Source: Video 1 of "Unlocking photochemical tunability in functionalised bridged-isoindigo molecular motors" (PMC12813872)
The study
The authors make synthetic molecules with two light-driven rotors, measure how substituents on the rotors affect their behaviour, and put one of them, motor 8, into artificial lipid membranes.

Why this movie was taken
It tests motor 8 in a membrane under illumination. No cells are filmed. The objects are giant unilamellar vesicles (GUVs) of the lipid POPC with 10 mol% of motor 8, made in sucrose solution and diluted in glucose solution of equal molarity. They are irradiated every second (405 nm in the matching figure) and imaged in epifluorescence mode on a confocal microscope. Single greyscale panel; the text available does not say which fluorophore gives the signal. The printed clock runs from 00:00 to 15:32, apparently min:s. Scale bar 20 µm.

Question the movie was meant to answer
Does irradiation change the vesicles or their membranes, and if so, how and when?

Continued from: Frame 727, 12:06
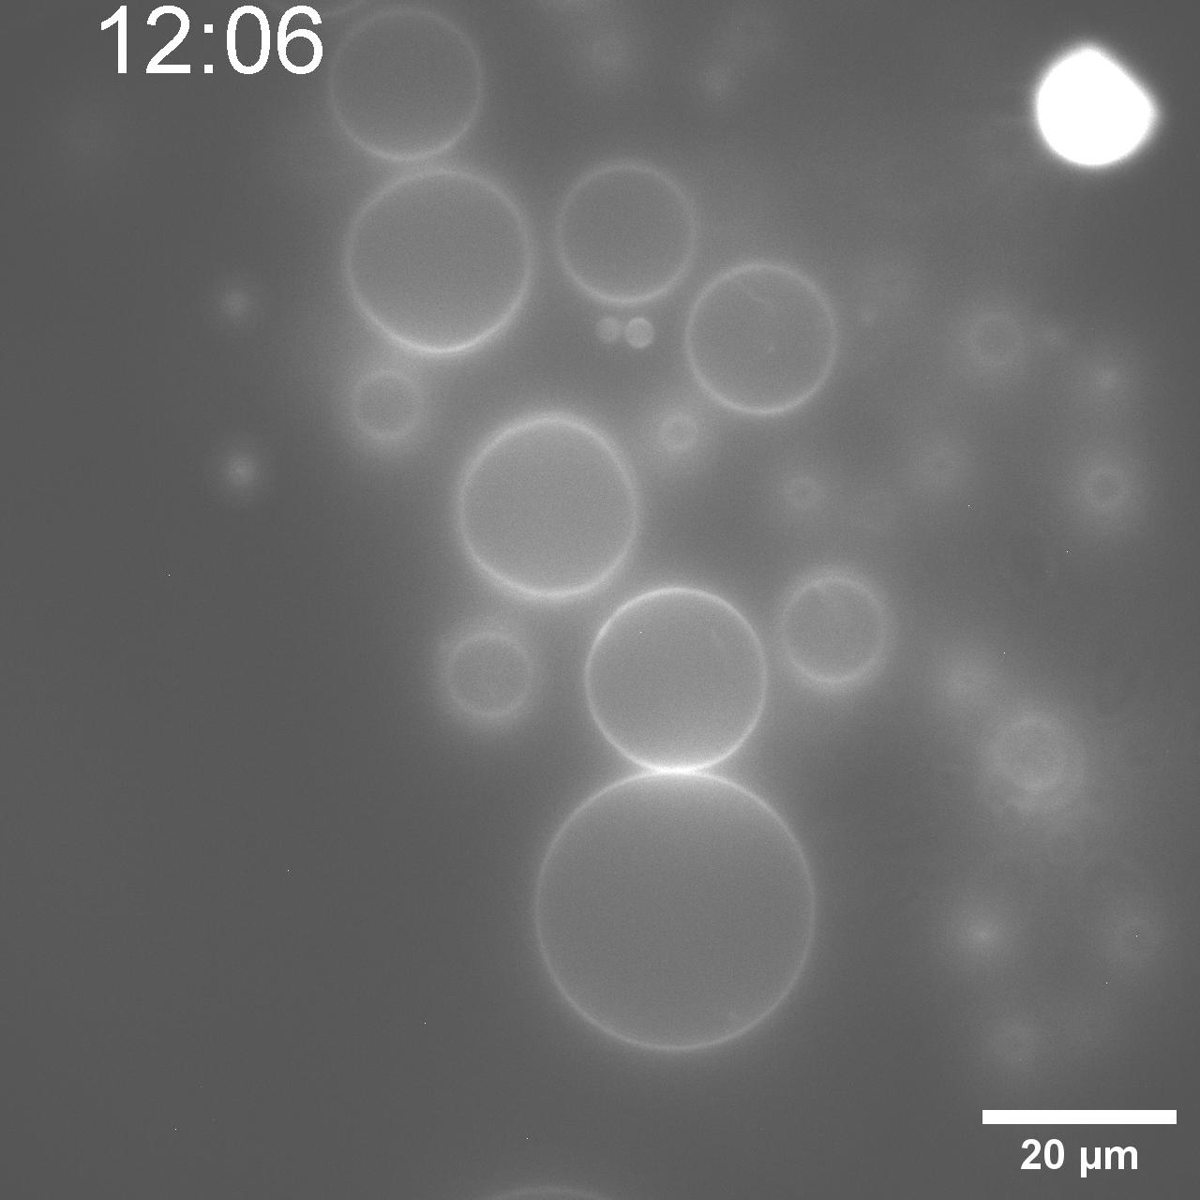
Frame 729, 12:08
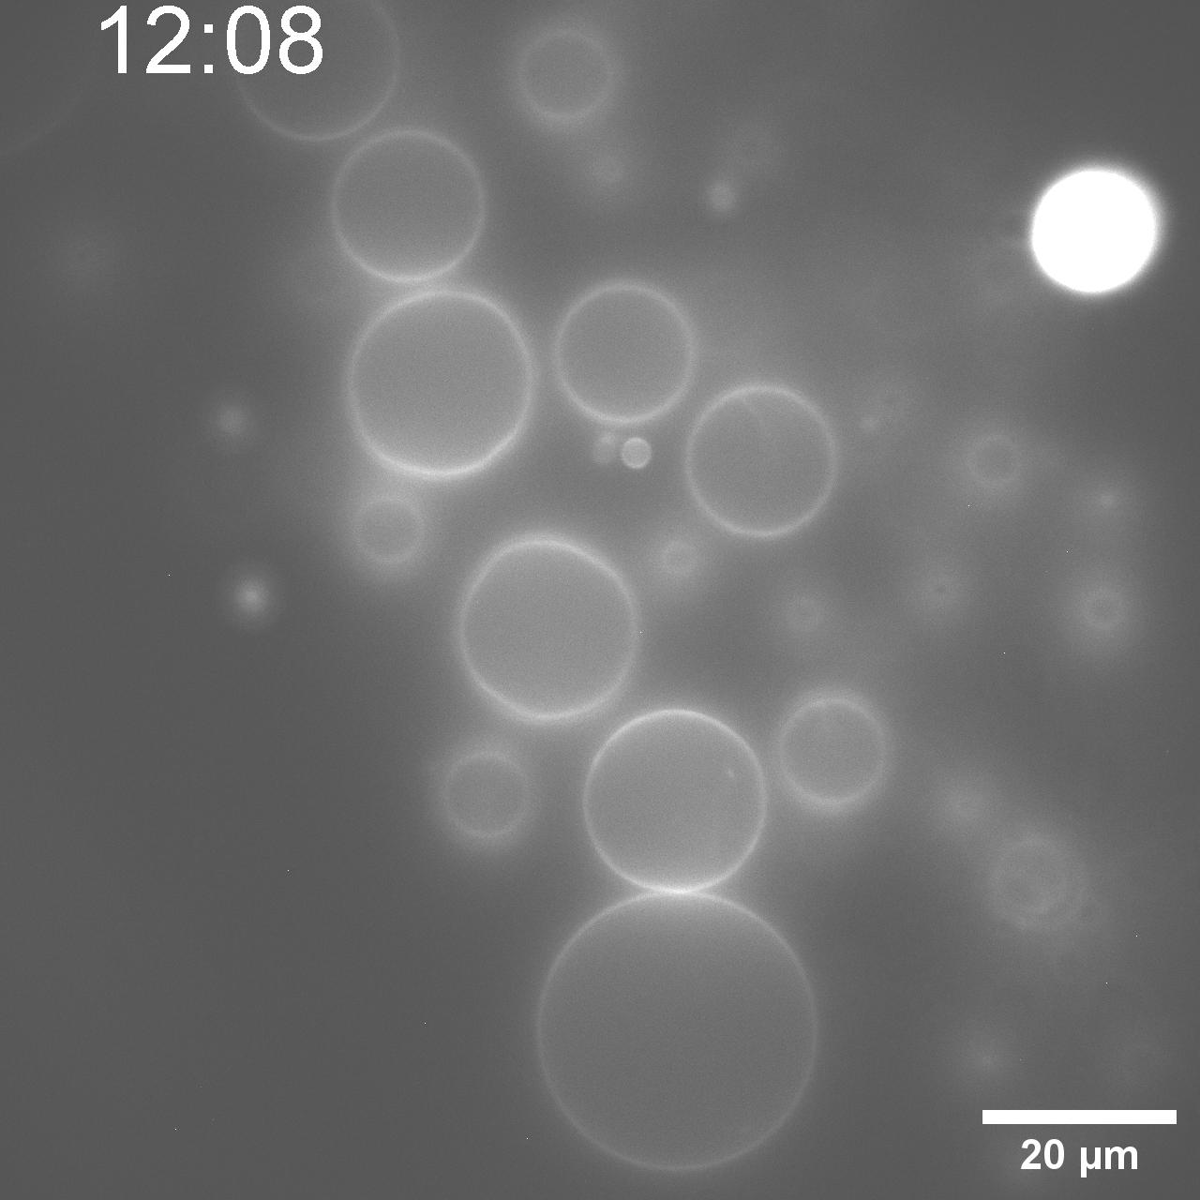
The upper bright vesicle's membrane becomes slightly faceted again after nearly rounding at 12:06, with its size almost unchanged, so it still looks slack and fluctuating. The upper large one is also elongated again, about 18.3 by 19 µm. Nearly everything, including the very bright body, moves together by about 12.5 µm, which fits another stage move; shear from it may contribute to these shape changes.

The bright body now looks round, about 13 µm across. Its straight side disappears as it leaves the corner of the field, which supports clipping there rather than a facet that relaxed. It could be a droplet, a dense aggregate or a packed multilamellar vesicle; saturation hides its interior.

Tubules keep shifting through focus: the medium vesicle's strand now runs inward from near its rim, its separate dot is gone, and a dot with a short tail returns in the lower bright vesicle. The lower pair remains in contact, round and unfused.

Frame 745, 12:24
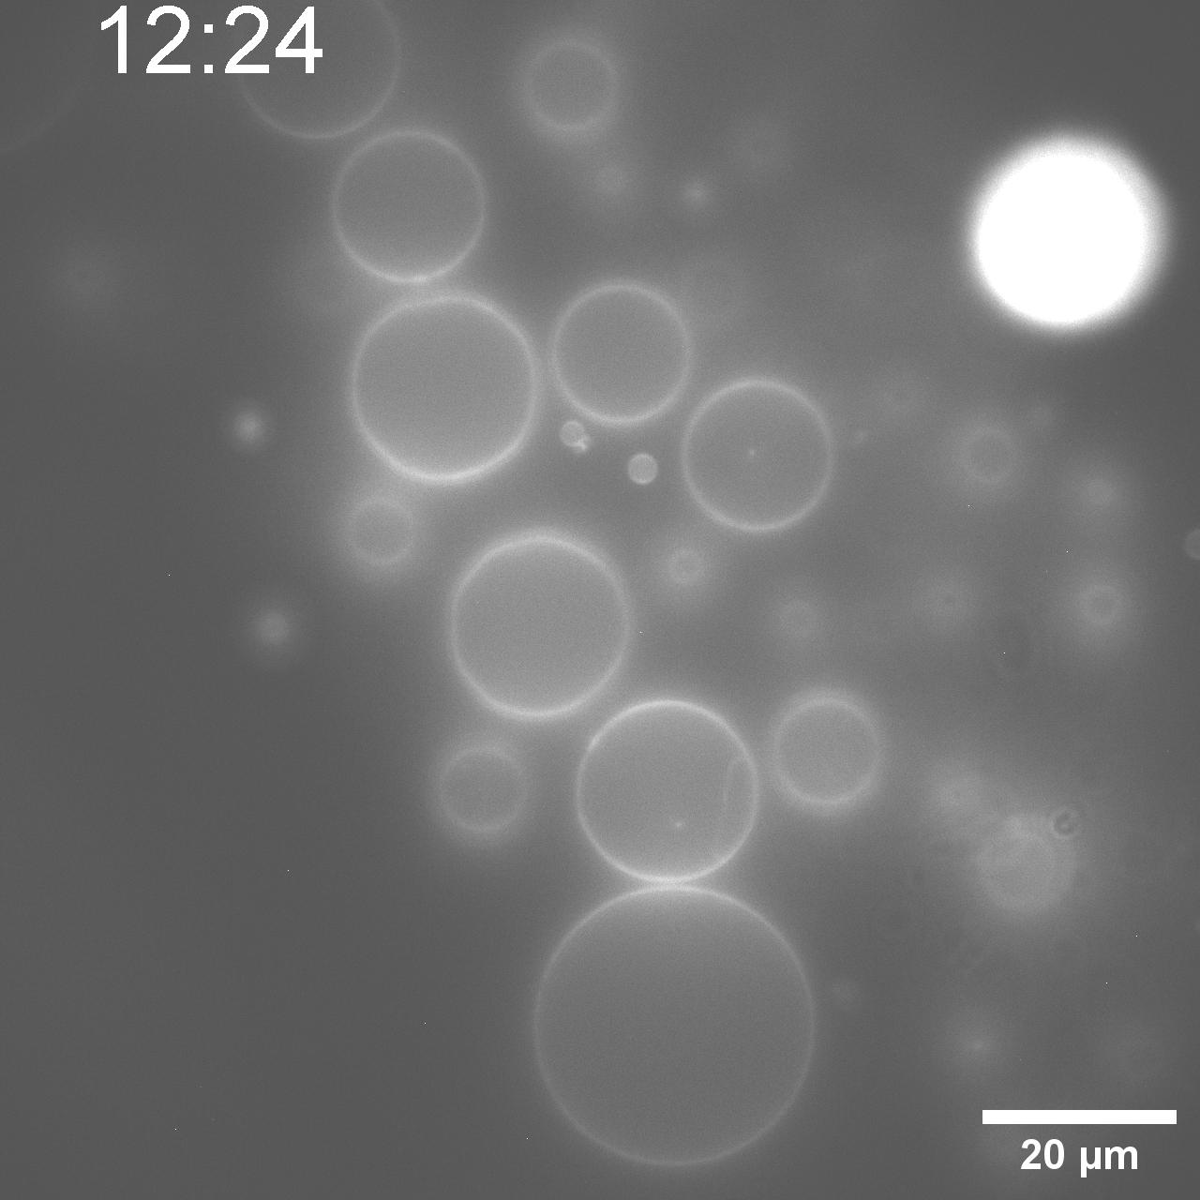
The very bright body now looks about 19 to 20 µm across, up from about 13 µm sixteen seconds earlier, with much of the gain by 12:12 and again by 12:20, while the large vesicles keep their diameters. Real swelling on this scale would mean roughly a threefold volume rise. More likely this is a thick, lipid-rich body drifting vertically, so that a wider section enters focus or blur spreads its saturated signal; its edge also softens. Spreading or light-driven swelling remains possible.

The upper bright vesicle's membrane is rounder again, continuing its reversible fluctuations. The medium vesicle's tubule fades from view, returns as a short rod and then a dot, while the lower bright vesicle shows curled strands and finally a long arc beside the rim plus a dot. These forms again fit bending through focus. The two small vesicles separate to about 7 µm, so they were not firmly joined. The lower pair remains in contact and unfused.

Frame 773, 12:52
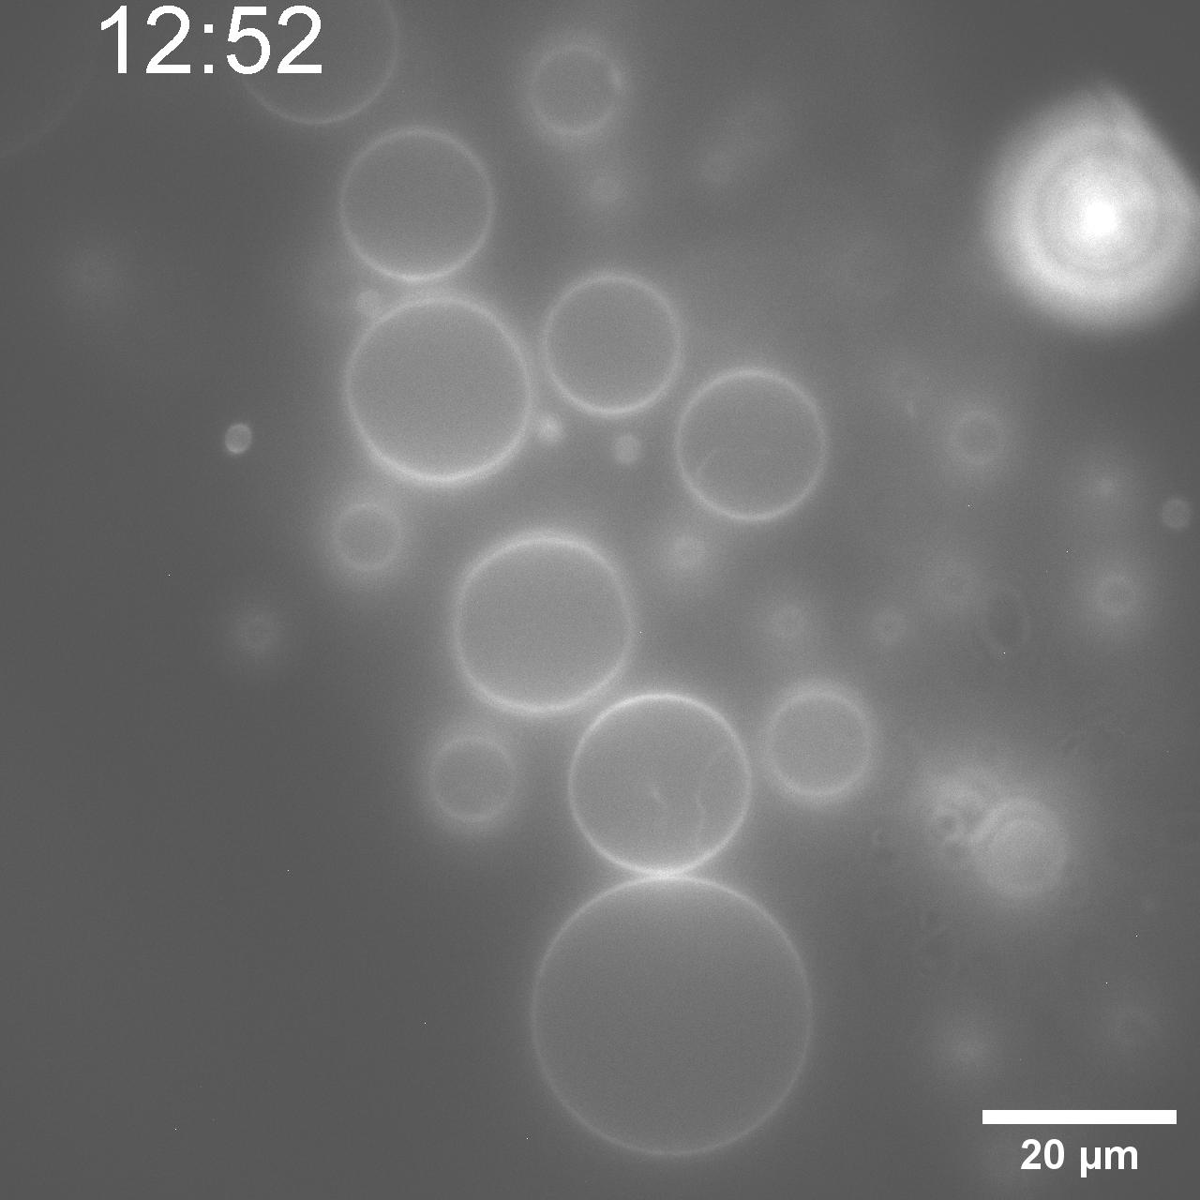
The very bright body is probably moving vertically rather than swelling. By 12:44 its saturated disc has given way to a bright core with concentric rings. Its outer width stays near 20 µm, and by 12:52 it is dimmer. Partial rings had appeared at 12:28 and were hidden again by 12:38, a reversal that suits defocus of a compact, strongly fluorescent lipid mass better than steady bleaching or disassembly. The rings could instead be stacked bilayers, but diffraction would look the same. A straight side and corner return as the blur widens near the field edge, again fitting clipped out-of-focus light.

The lower pair stays unfused. The medium vesicle's tubule goes from dot to curl, hook and rod, then lies near the rim, while the lower bright vesicle ends with two strands; both fit thermal bending. The medium vesicle is still taut, whereas the lower bright one, tight ten minutes ago, again undulates by about 0.5% of its radius and is slightly narrower. Its tubules may no longer be absorbing all of its spare area, although the movie cannot say whether light is supplying more.

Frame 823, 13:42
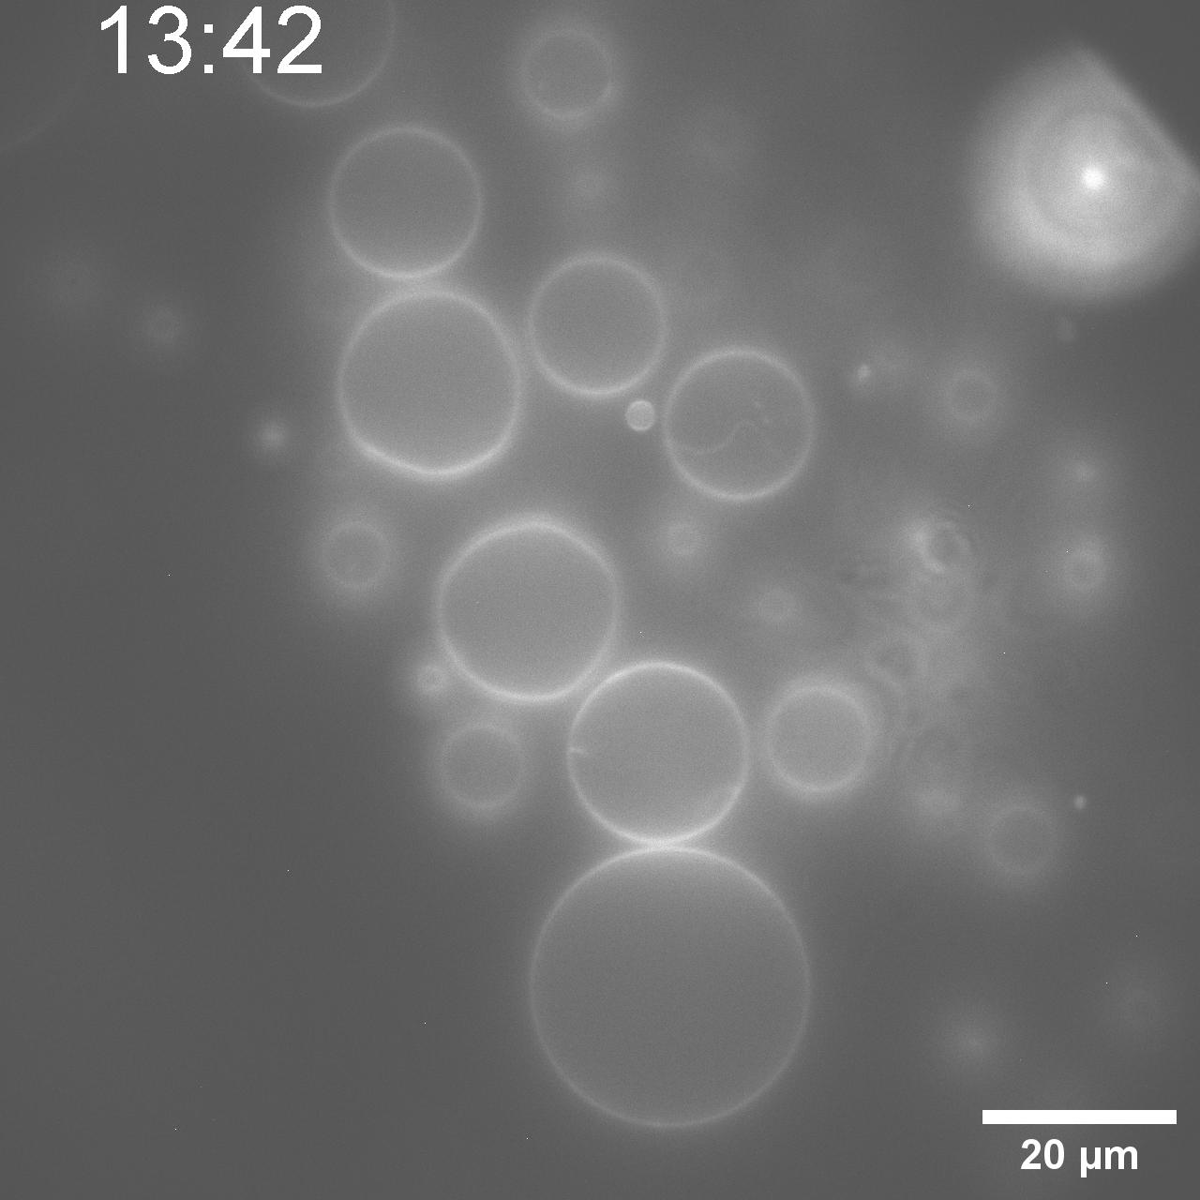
Membrane area stays stored in flexible tubules, most plainly in the medium vesicle. Its strand lengthens in view to a bent thread roughly 15 µm long by 13:16, about the vesicle's own diameter, yet only a dot remains eight seconds later. Separate segments follow, then a wavy thread running in from the rim. Thermal bending through focus explains this better than rapid growth and reabsorption. In the lower bright vesicle, two strands give way to an arc and finally a short rod projecting inward from the rim, again suggesting a tubule anchored to the bilayer.

The upper large vesicle ends slightly angular along its lower edge, so it still looks slack. Large diameters hold steady, and the lower pair remains in contact without fusing.

The bright body dims and blurs outward around a shrinking central point, supporting further vertical drift over swelling. A hazy lipid cluster drifts off the blurred vesicle beside it, leaving a dim, ordinary-looking rim; overlap probably created that vesicle's earlier brightness.

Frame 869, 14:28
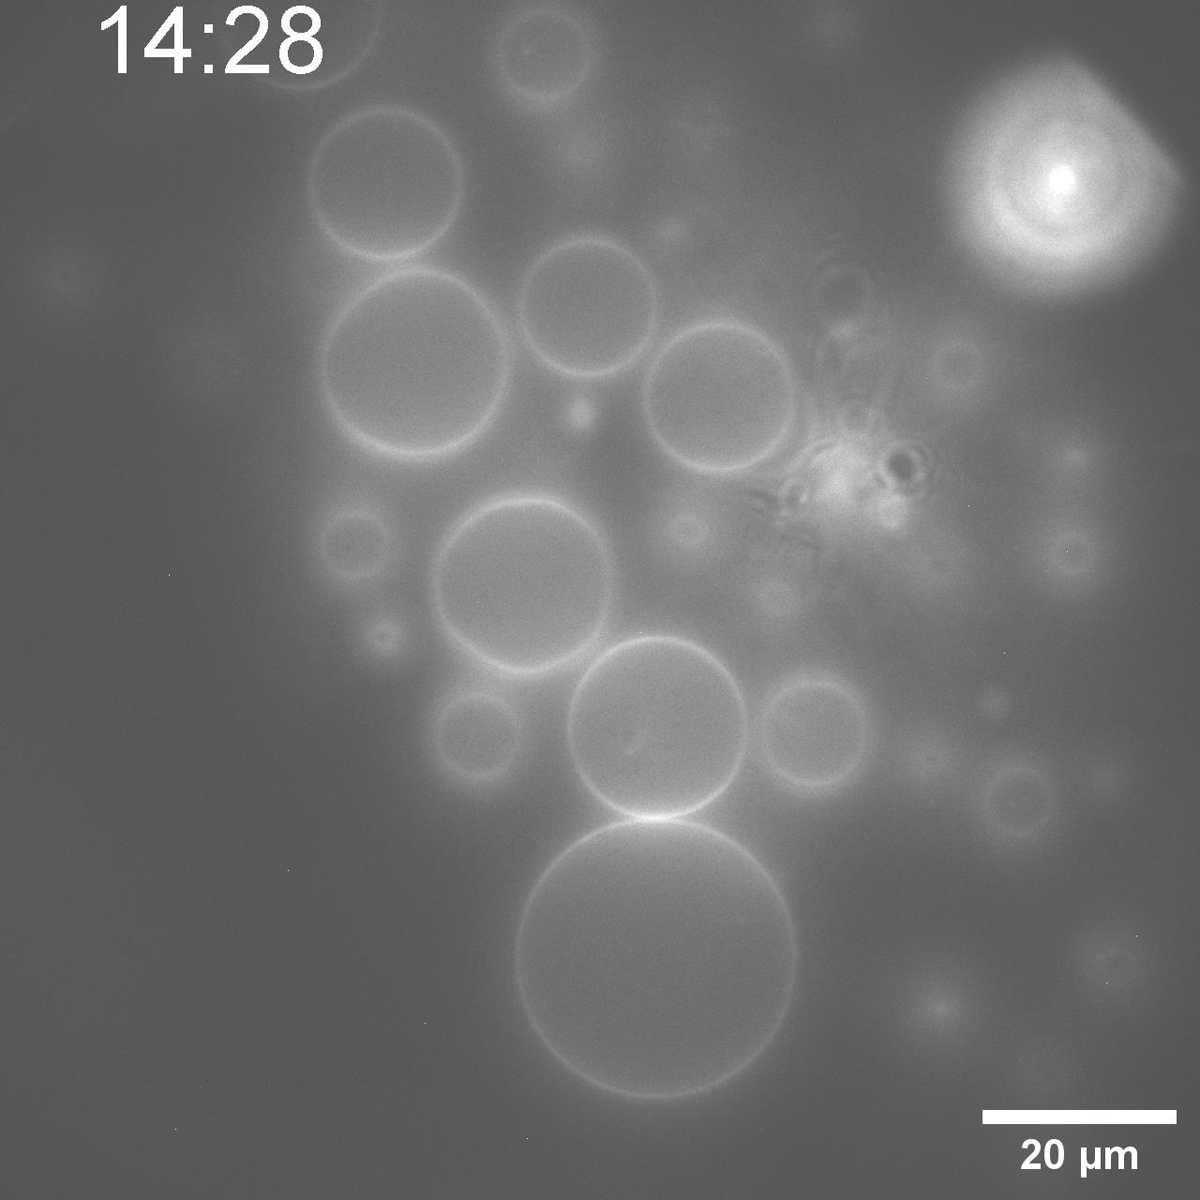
The vesicle membranes remain closed with nearly constant area, while a loose lipid cluster drifts about 9 µm relative to them, toward the medium vesicle. It carries dark-centred rounded bodies, whose contrast reverses within seconds as the cluster comes into sharper view. They are probably small vesicles or droplets passing through focus and bending the surrounding glow, rather than pores opening in a membrane. A small vesicle, about 4 µm wide, sharpens beside one by 14:20, but its emergence shows no neck to indicate budding.

The medium vesicle's tubule goes from a long curve to separate segments to a faint streak, then leaves view. The lower bright vesicle's strand stretches into an arch of about 10 µm by 13:56, then shows as rods and a dot. Both again fit bending through focus. The upper large vesicle regains a rounder outline, and the lower pair stays unfused.

The very bright body repeatedly brightens and dims, supporting vertical drift over steady swelling or bleaching.

